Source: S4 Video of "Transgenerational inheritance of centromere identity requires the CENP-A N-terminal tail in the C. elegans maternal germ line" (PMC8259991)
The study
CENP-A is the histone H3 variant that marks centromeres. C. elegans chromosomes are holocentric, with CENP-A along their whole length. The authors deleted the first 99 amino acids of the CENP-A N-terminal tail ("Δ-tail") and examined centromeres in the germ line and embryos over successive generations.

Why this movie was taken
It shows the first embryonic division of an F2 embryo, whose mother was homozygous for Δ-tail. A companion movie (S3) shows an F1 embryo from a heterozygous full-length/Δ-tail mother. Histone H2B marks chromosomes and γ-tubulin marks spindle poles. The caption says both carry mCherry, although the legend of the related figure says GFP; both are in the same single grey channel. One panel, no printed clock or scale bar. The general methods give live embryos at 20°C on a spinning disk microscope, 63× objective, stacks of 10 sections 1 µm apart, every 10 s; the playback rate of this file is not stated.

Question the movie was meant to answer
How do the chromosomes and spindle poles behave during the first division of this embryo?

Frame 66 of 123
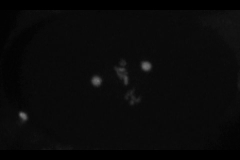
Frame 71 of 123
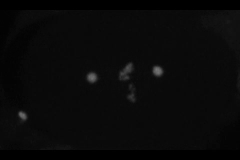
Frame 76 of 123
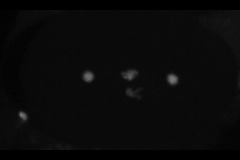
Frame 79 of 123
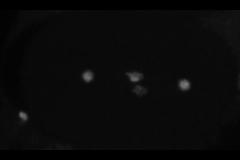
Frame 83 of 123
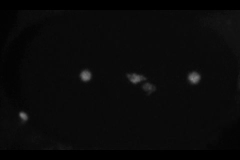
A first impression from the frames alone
Spindle poles run apart in prometaphase while the chromatin stays unsegregated. Seen: pole spacing more than doubles between frames 66 and 86, while the H2B clusters stay near mid-spindle with no paired sister sets. The earlier comparison puts the start about 40 s after maternal envelope breakdown, well before sisters part in the F1 embryo. Established: load-bearing kinetochores normally resist cortical pulling. Inference: the poles separate because Δ-tail chromatin carries almost no load, not because anaphase is early. Pole movement then reports functional centromere loss without a centromere marker.

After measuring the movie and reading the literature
Spindle poles part early without working kinetochores
In one filmed embryo whose mother could not rebuild centromeres, the two spindle poles sprang apart before the chromosomes separated, which the source paper already states, plots and attributes to missing links between poles and chromosomes.

Three tests that would settle the cause cannot be run on these files: separase or cyclin B timing, reduced cortical force, and 3D pole tracking. What follows rests on one F2 and one F1 embryo with marked poles.

In a normal C. elegans zygote the cortex pulls the spindle poles apart, and chromosomes attached to both poles hold them together until the sisters part. In the F2 embryo (1 of 1) they are not held. The file contains 72 distinct images padded to 123. Pole distance goes from 52 px at frame 66 to 114 px at frame 86 over 12 real intervals, then stays flat; the posterior pole does about 80% of the moving. Chromatin stays near mid-spindle, compact and unpaired, until about frame 81, then stretches from frame 83, so the last images of the claimed window are not chromatin-still. In the F1 embryo (1 of 1) the poles hold at 56-59 px while a plate forms, start to spread at about frame 85 and continue as the sisters part at frames 91-93. Tilt cannot explain the F2 gain: the full 9-um stack depth would raise 52 px only to about 63 (inference).

The load-loss interpretation is supported. No metaphase plate appears in 3 of 3 F2 kinetochore-protein movies, against a KNL-2 plate in 1 of 1 F1 movie. The measurements that lean the other way are these: after envelope breakdown, F2 chromatin spreads about 30 s sooner than F1 sisters part, and the posterior centrosome flattens sooner in F2. A slightly faster cell cycle is therefore not excluded, but it is smaller than the roughly 70-s lead in pole separation, and the breakdown times were read by eye. That cortical pulling drives the poles is established for this cell and was not tested here.

None of this is new. The paper says 'the lack of tension causes the spindle poles to move away from each other prematurely' and shows the stills and both curves in Fig 5C and 5D. My F2 curve, counted from paternal breakdown, agrees with theirs; the first reader's 40 s comes from counting from maternal breakdown. That pole movement reports attachment without a centromere marker is also a standard assay: PMC5818066 states it and cites work back to 2001, and PMC6303103 uses it with a separase sensor to separate it from early anaphase.

Verdict: a correct reading, and the result this movie was published to show.

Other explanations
1) Early anaphase or an advanced cell cycle (about 5%). My first report said a centrosome clock was not advanced; that was too strong. Counting from breakdown, chromatin begins to spread along the axis at about 170 s in F2 and sisters part at about 200 s in F1. The posterior centrosome has an axis ratio of 1.5 by frame 98 in F2 but still 1.02 at frame 103 in F1. Both go against an unchanged clock. They suggest a lead of roughly 30 s, less than the roughly 70-s lead in pole separation, and centrosome shape also depends on pulling force, so it is not a pure clock. Posterior brightness falls at similar times. 2) Tilt into view (<1%): bounded above. 3) Duplicate or spliced frames: present, but identical in pattern in both movies. 4) Delayed rather than absent attachments, as with NUD-2 or ROD-1 loss (about 2%): there the poles recover to control distances by anaphase; here there is no recovery. 5) Condensation failure as the prime cause (about 1%): condensation is defective in F2, but hcp-6 loss gives only slightly premature separation.

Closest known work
Nearest: PMC8259991, the source (opened passages and figures): same observation, same explanation, same F1/F2 comparison; nothing of the finding is left as new. PMC5818066 (opened): says premature pole separation before anaphase onset indicates defective load-bearing attachments, citing Oegema 2001, Desai 2003, Cheeseman 2004, Gassmann 2008; differs in gene, and its defect recovers. PMC6303103 (opened): pole distance as indirect read-out of such connections, and a separase sensor showing early separation after HCP-1/2 or CLS-2 loss is not early anaphase; different genes. PMC8714079 (opened): pole-separation kinetics for a knl-2 phosphosite mutant and hcp-6 RNAi, compared with knl-2 depletion; text only, its Fig S3C not seen. PMC11634037 (opened): pole separation used to infer attachment strength in a CENP-C mutant; opposite sign. PMC11423810 (opened): csr-1 depletion, no change in first-division pole separation. Oegema 2001, Desai 2003 and Maddox 2007 were not opened.

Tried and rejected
Posterior-centrosome shape and brightness as a cell-cycle clock: shape came out earlier in F2, brightness similar, so it does not settle the early-cycle rival. Nuclear-haze area as an automatic breakdown clock: too gradual in F1. Late axial extents above 70 px: threshold artefacts after decondensation. F1 frame 97: posterior pole lost by the tracker, dropped. S2, S6 and S8: no pole marker, so no pole distance.

